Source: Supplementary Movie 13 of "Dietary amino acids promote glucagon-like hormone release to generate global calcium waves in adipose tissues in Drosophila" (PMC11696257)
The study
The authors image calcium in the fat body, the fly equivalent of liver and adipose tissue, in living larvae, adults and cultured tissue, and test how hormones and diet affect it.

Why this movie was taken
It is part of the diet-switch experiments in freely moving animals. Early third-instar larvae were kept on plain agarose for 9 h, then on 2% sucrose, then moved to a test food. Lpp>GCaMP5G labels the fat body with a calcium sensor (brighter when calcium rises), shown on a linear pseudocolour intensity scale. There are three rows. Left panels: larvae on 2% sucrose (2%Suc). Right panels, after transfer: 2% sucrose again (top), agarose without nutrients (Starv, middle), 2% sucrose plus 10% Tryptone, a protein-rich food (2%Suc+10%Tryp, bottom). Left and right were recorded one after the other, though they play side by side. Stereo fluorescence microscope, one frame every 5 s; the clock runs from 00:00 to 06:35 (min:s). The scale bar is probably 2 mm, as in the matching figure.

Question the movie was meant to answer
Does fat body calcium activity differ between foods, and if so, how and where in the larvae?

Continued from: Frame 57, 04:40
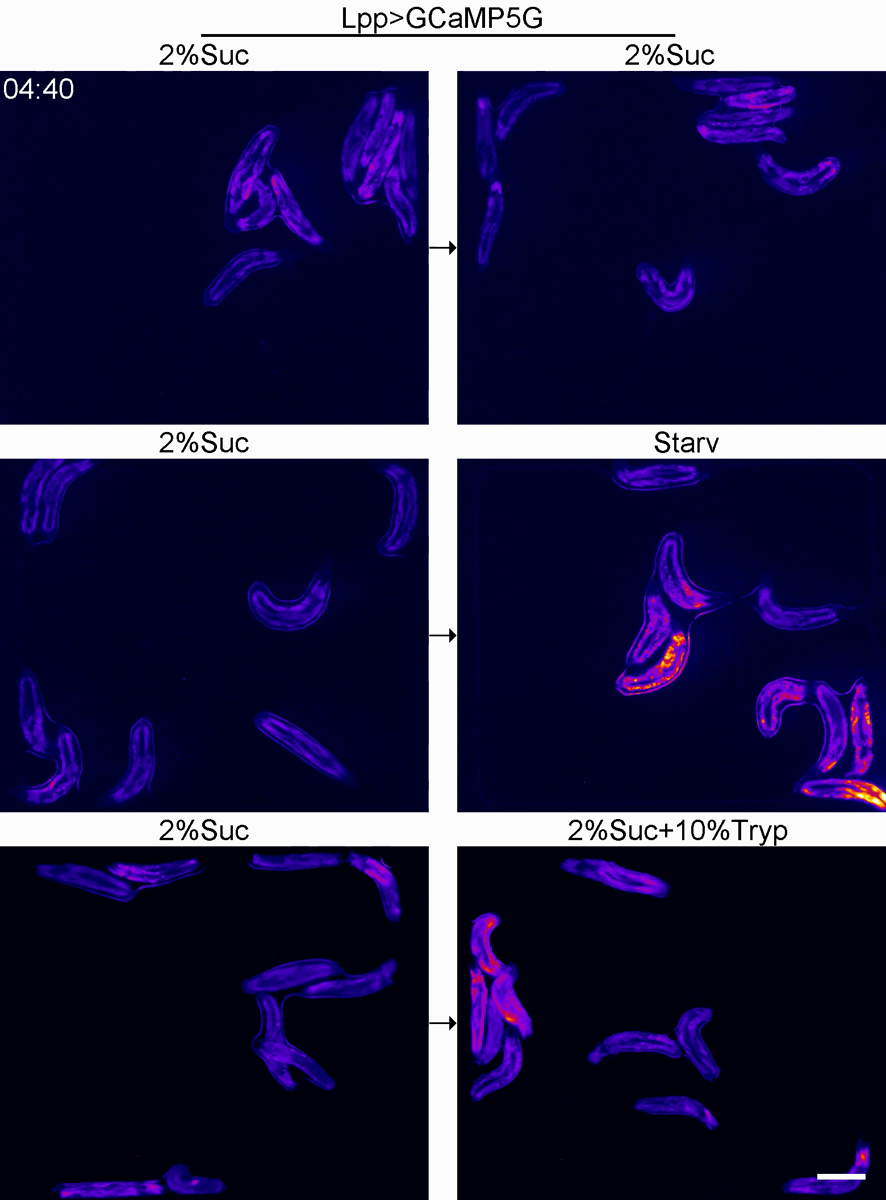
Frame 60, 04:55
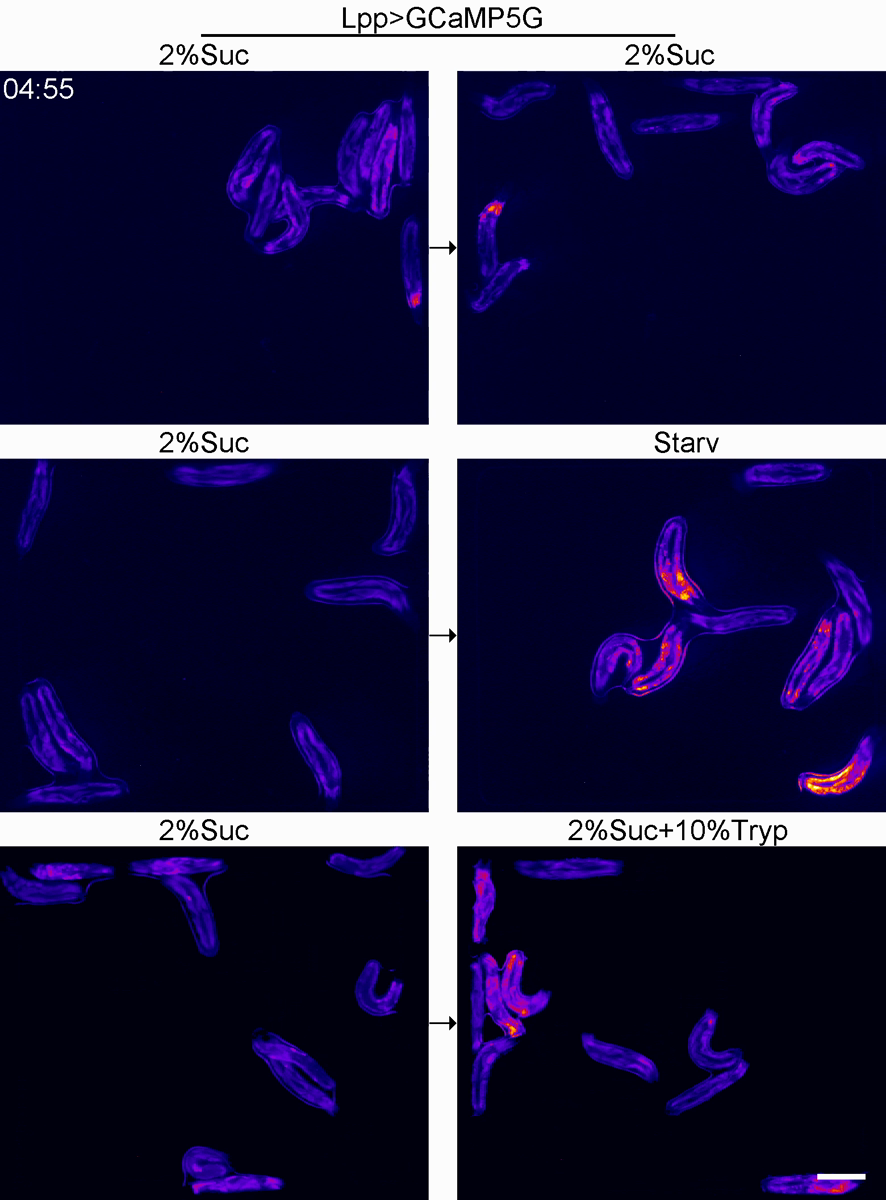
The lowest starved larva now carries its calcium response along nearly the whole fat body. GCaMP5G is strongest toward one end at 04:45, lines most of the length by 04:50, and by 04:55 is strongest toward the opposite end while the starting end dims. Recovery behind a moving peak repeats the earlier end-to-end responses on both starvation and sucrose. It fits a calcium wave, driven by store release relayed between adipocytes or by hormone arriving along the body.

Other starved animals are out of phase. The central cluster's lower larva falls from a continuous bright lobe to patches, while the upper one strengthens its end focus and extends it inward. A side-cluster larva gains foci at both ends.

On tryptone, the side-cluster animals keep raised calcium as they separate and bend, with their hot spots shifting, and the corner larva's end focus becomes a longer active stretch. Sucrose tissue still fires locally: one re-transferred larva keeps a weak focus at the end its signal reached last, another lights an end by 04:50, and a top "before" larva does so by 04:55.

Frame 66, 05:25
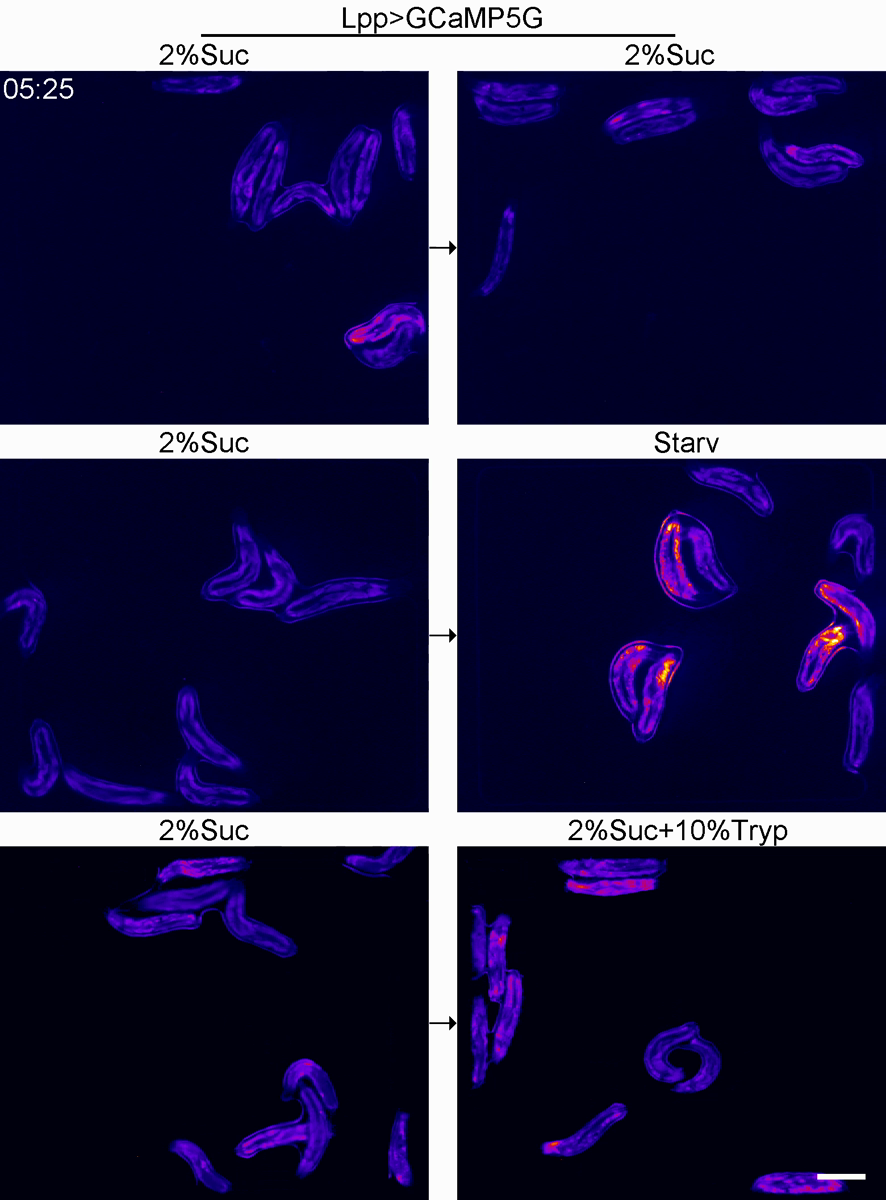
Starved adipocytes again carry activity from one end of a fat body to the other. In the central cluster's nearly stationary upper larva, GCaMP5G is strongest at one end at 04:55, extends along most of the length by 05:05–05:10, then peaks at the opposite end by 05:15–05:25 as the starting end dims. Its lower neighbour quietens by 05:05, then refires from 05:15, so adipocyte tissue can respond again within tens of seconds. The lowest animal clears most of its calcium by 05:10, while two side-cluster larvae intensify.

On tryptone, a larva crawling from the side to the upper wall holds moderate calcium along its length, whereas the corner response weakens and a dim crawler gains an end focus.

The re-transferred sucrose focus travels too: it leaves its end by 05:00–05:05, is mid-body at 05:10 and leaves only weak signal in the far half by 05:20–05:25. Sucrose tissue can thus carry a full-length wave at much lower intensity than starved tissue. A top "before" larva recruits a lobe. The starvation group's "before" larvae stay quiet while touching and bending, so contact alone does not trigger activity.

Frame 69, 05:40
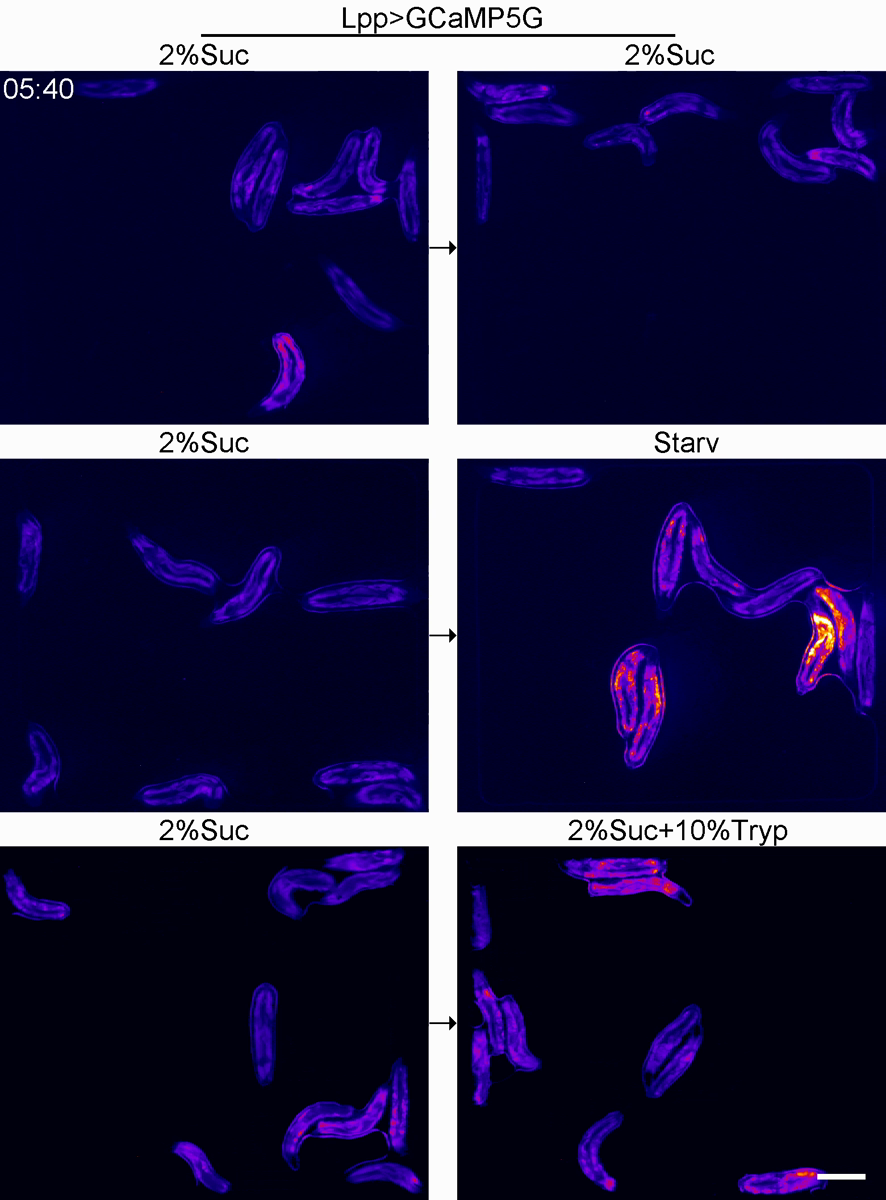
Starved adipocytes now sustain and extend strong calcium responses in neighbouring animals while another clears its own. In the side cluster, the lower larva's GCaMP5G signal intensifies from 05:30 and by 05:40 fills a long, near-saturated stretch. Its partner also stays active along a lobe. In the central pair lying side by side, one larva's compact focus at 05:25 becomes a chain of active patches down the lobe by 05:40, and the other strengthens patches toward one end. Local relay or dispersed hormone-responsive cells could produce such a chain. The larva above them falls from a continuous bright lobe to small foci, completing another recovery.

On tryptone, the upper-wall larva keeps calcium raised along its length with a stronger end, and its neighbour now gains foci. The corner larva refires at one end, but the coiled pair stays dim even as it uncoils.

Sucrose-fed responses are weaker: the top "before" larva's end focus softens after it separates from a dim neighbour, and the starvation group's "before" larvae remain quiet.

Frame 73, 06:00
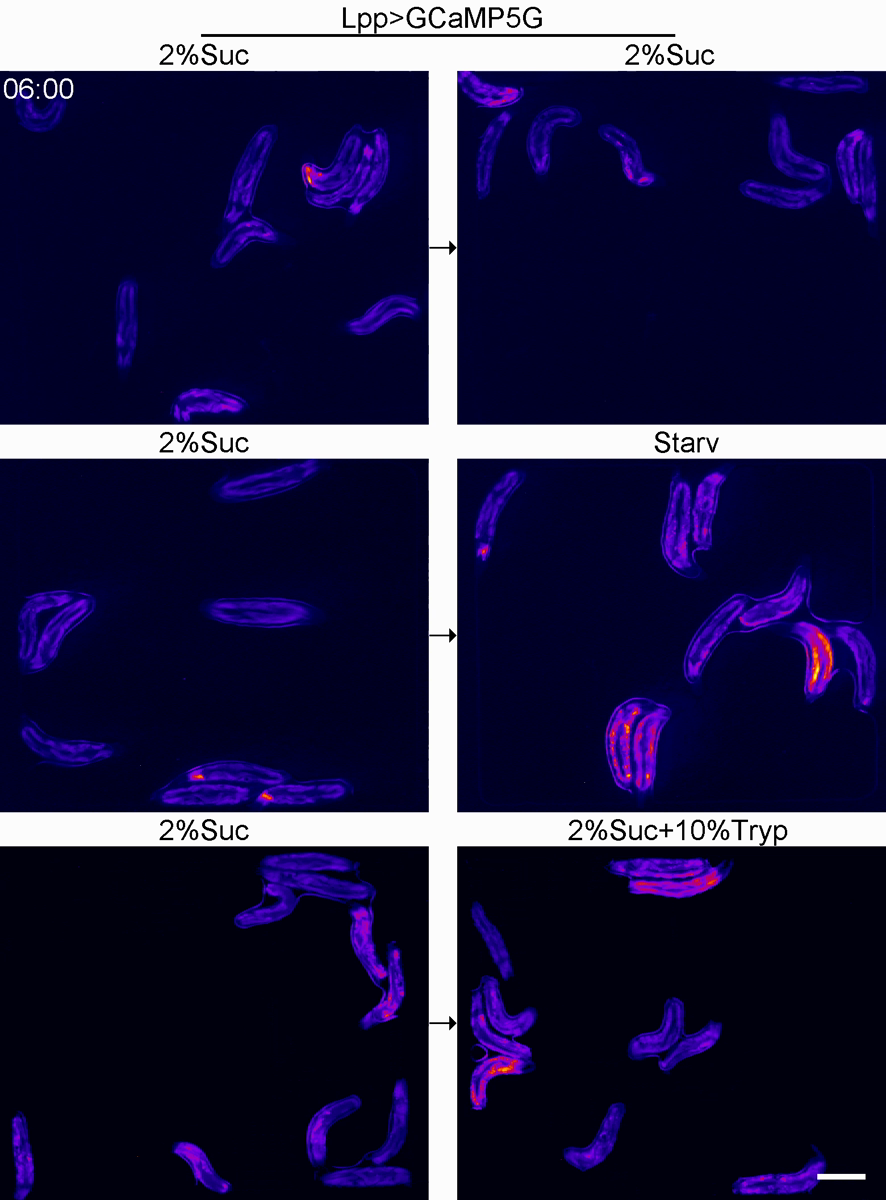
Sucrose-fed fat body now starts new local calcium responses in every sucrose panel. In the starvation group's "before" panel, quiet until 05:50, one larva lights an end at 05:55 and a neighbour does so by 06:00. A top "before" larva gains an intense end focus as an earlier responder fades, and two re-transferred larvae also rise. These foci are small, so sucrose evidently permits initiation; low hormone drive or weak coupling may limit spread, though the newest could still expand.

Starved tissue sustains larger responses. The side-cluster larva drops from near saturation but keeps a long stretch of lobe active at 06:00, while its partner appears to recover as they separate. The central pair retains strings of small hot spots, suggesting repeated firing by dispersed adipocytes rather than one passing front.

On tryptone, a side-wall larva's moderate signal rises from 05:50, peaking toward one end. The upper-wall animal stays high along its body through bending and straightening, while the corner focus fades.

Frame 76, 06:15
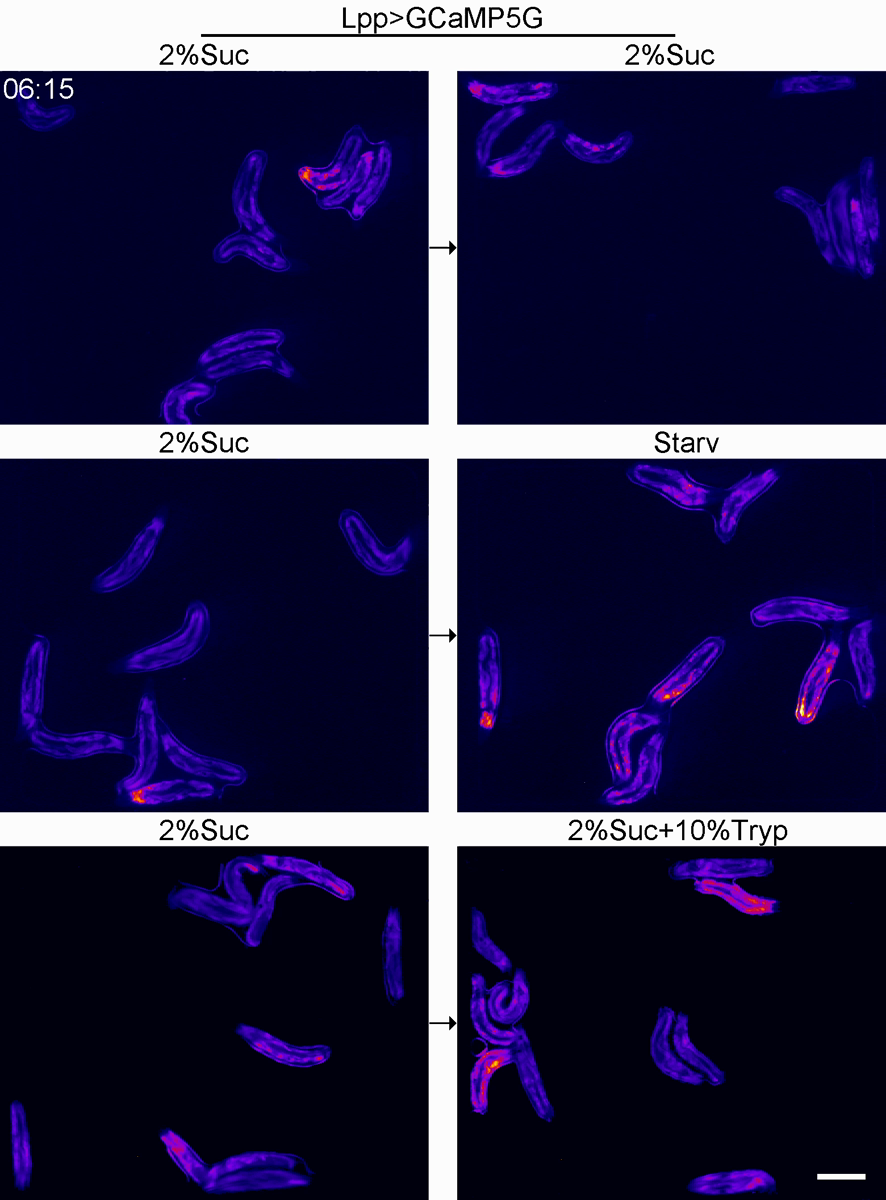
Sucrose-fed fat body now shows both fates of a local response: fading and spread. In the starvation group's "before" panel, one of the two new end foci is nearly gone by 06:05, while the other persists and enlarges only slightly by 06:15. Larvae pressed against it stay dim. In the top "before" panel, the end focus persists while patches of high GCaMP5G extend inward from 06:10, over roughly half the body by 06:15. Sucrose therefore does not always block recruitment; a focus probably needs to outlast or exceed some threshold to engage neighbouring adipocytes.

In starvation, the side-cluster response moves on rather than just shrinking: the half that fired first dims from 06:05, and signal is strongest at the opposite end by 06:10–06:15, about 45 s after it began. The central pair's hot spots weaken, the wall larva's end focus grows, and the larva beside the pair strengthens its foci at one end from 06:10.

On tryptone, the upper-wall larva keeps calcium raised along its body through sharp bending, and the side-wall larva stays active around a persistent hot spot, again favouring prolonged drive in some animals.

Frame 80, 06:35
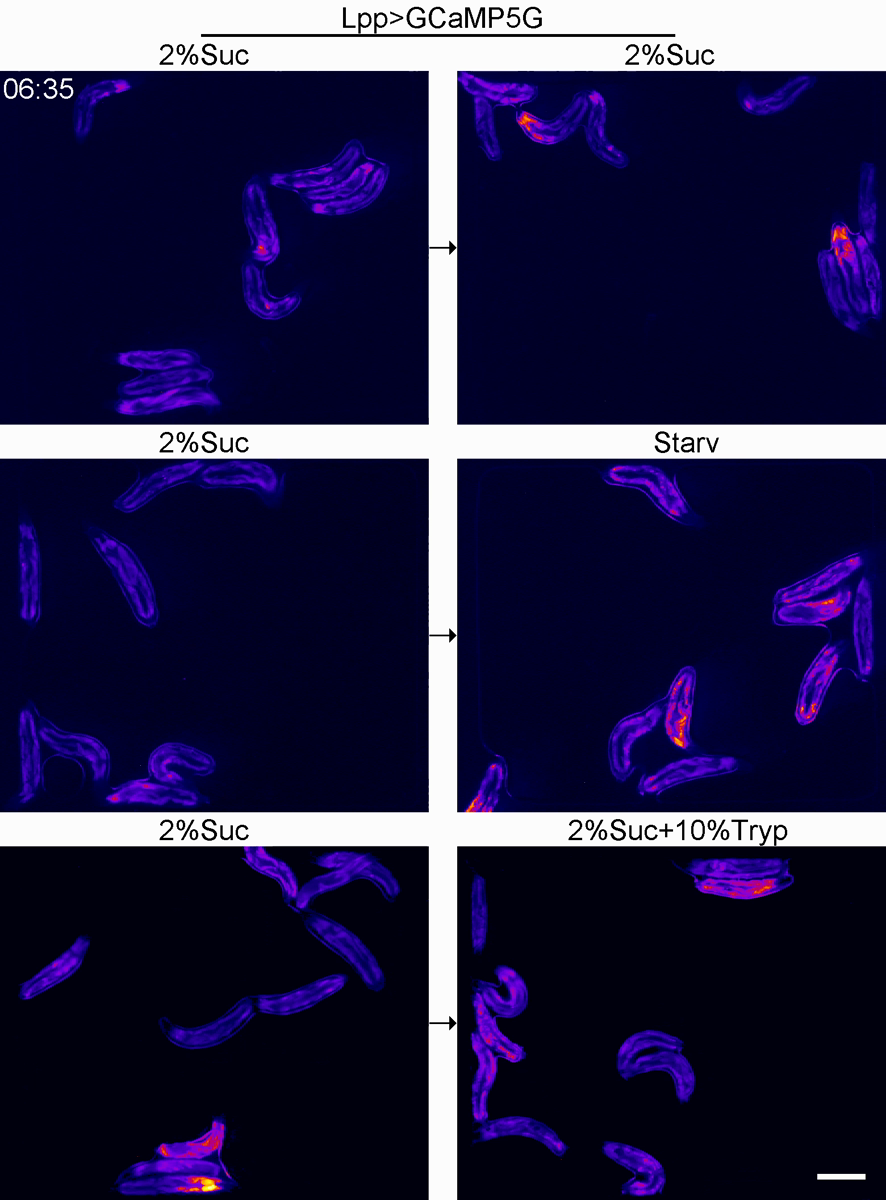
Sucrose-fed fat body ends the movie with some of its strongest local responses, so sugar alone does not keep adipocytes quiet. In two re-transferred larvae, end foci appear at 06:20–06:25 and reach slightly inward by 06:35. In the tryptone group's "before" panel, one larva raises calcium along much of its body from 06:20, and another lights an intense end from 06:25. In the top "before" response, the end dims by 06:25 while patches persist further inward, then weaken.

Starved adipocytes keep changing roles: the side-cluster larva recovers to patches, a neighbour activates a lobe stretch, and the larva beside the central pair extends its end focus into an intense stretch. On tryptone, the upper-wall larva stays raised along its body, while the side-wall hot spot fades.

Overall, all foods permit end-first, travelling responses, but in different amounts. Over the movie, high GCaMP5G signal occupies about 18% of larval area in starvation against under 1% in the same group before, about 17% against 5% with tryptone, and about 6% both times on sucrose. Starved waves are brighter, and tryptone also holds calcium raised in a few animals. AKH drive plus local coupling could explain this; neither is manipulated here.

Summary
The larval fat body is a sheet of large adipocytes bathed in hemolymph. Circulating hormones can reach all of them, and gap junctions can pass calcium signals between neighbours. In this movie calcium usually rose first at one end of a fat body, then faded, stayed local or crossed the body. Starved larvae began with scattered foci (00:00). Their strongest responses then travelled end to end, with the starting end recovering first (01:20–01:55, 03:10–04:05, 03:35–04:10, 04:55–05:25, 05:25–06:15). Sucrose-fed larvae did the same less often (00:45–01:40, 01:20–02:00) or more faintly (04:15–04:40, 04:50–05:25), besides local foci and a joint response in two touching larvae (03:30–04:10). On tryptone, one larva carried a slower front (03:40–04:40), a few held moderate calcium along the body for long periods, and others stayed dim. Refiring took tens of seconds, and animals were not synchronised. AKH drive plus local coupling probably explains this; neither was manipulated here.

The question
Yes, activity differs by food in amount and duration, not in presence or absence. High GCaMP5G signal occupied about 18% of larval area in starvation against under 1% in the same group before, about 17% against 5% with tryptone, and about 6% both times on sucrose. Starvation gave the brightest travelling responses. Tryptone gave prolonged, lengthwise elevation in some animals (02:00, 03:35, 04:55) as well as waves. Sucrose gave mainly end foci (04:55, 06:35) with occasional spread. Activity most often started at a body end; which end is the head cannot be read reliably. However, there is one group per food, the sucrose panels differed before transfer, and larvae are few and cannot all be tracked, so the size of the effect is uncertain.

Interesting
First, several responses crossed a body of nearly 4 mm in about 30–45 s, roughly 85–130 µm/s if the bar is 2 mm, against under 1 µm/s for waves in fly wing discs (PMC4980486). In companion movies of this study, innexin-2 knockdown breaks waves into scattered cells in isolated fat body. Yet in one immobilised knockdown larva, speckled activity still runs head to tail with a delay near 50 s, much like the control. Hemolymph-borne hormone may therefore set the body-wide order while gap junctions smooth it locally. AKH is released partly through axons onto the heart, which helps disperse it (PMC8733639). Confidence in the speed is moderate, in the mechanism low to moderate. Stopping the heart, or imaging AKH cells and fat body together, would test it.

Second, starvation and tryptone both raised activity, although one removes food and the other adds it. In companion movies, starved larvae lacking the AKH receptor are nearly silent, and calcium in AKH cells falls on sucrose but stays or rises on tryptone. Sucrose may thus quieten fat body by lowering AKH release, with protein overriding it. Confidence is moderate; repeating this diet switch in AKH-receptor mutants would test it.

Third, some strong foci died with little spread (03:00–03:35), while weaker ones crossed the body (04:50–05:25), so brightness at the start does not predict recruitment. Some tryptone larvae also stayed raised beside dim siblings. Confidence in these outcomes is high, in their cause low. Dyed food to report recent feeding, a calcium-insensitive reference reporter and graded AKH on cultured tissue could separate intake, hormone level and cell sensitivity.

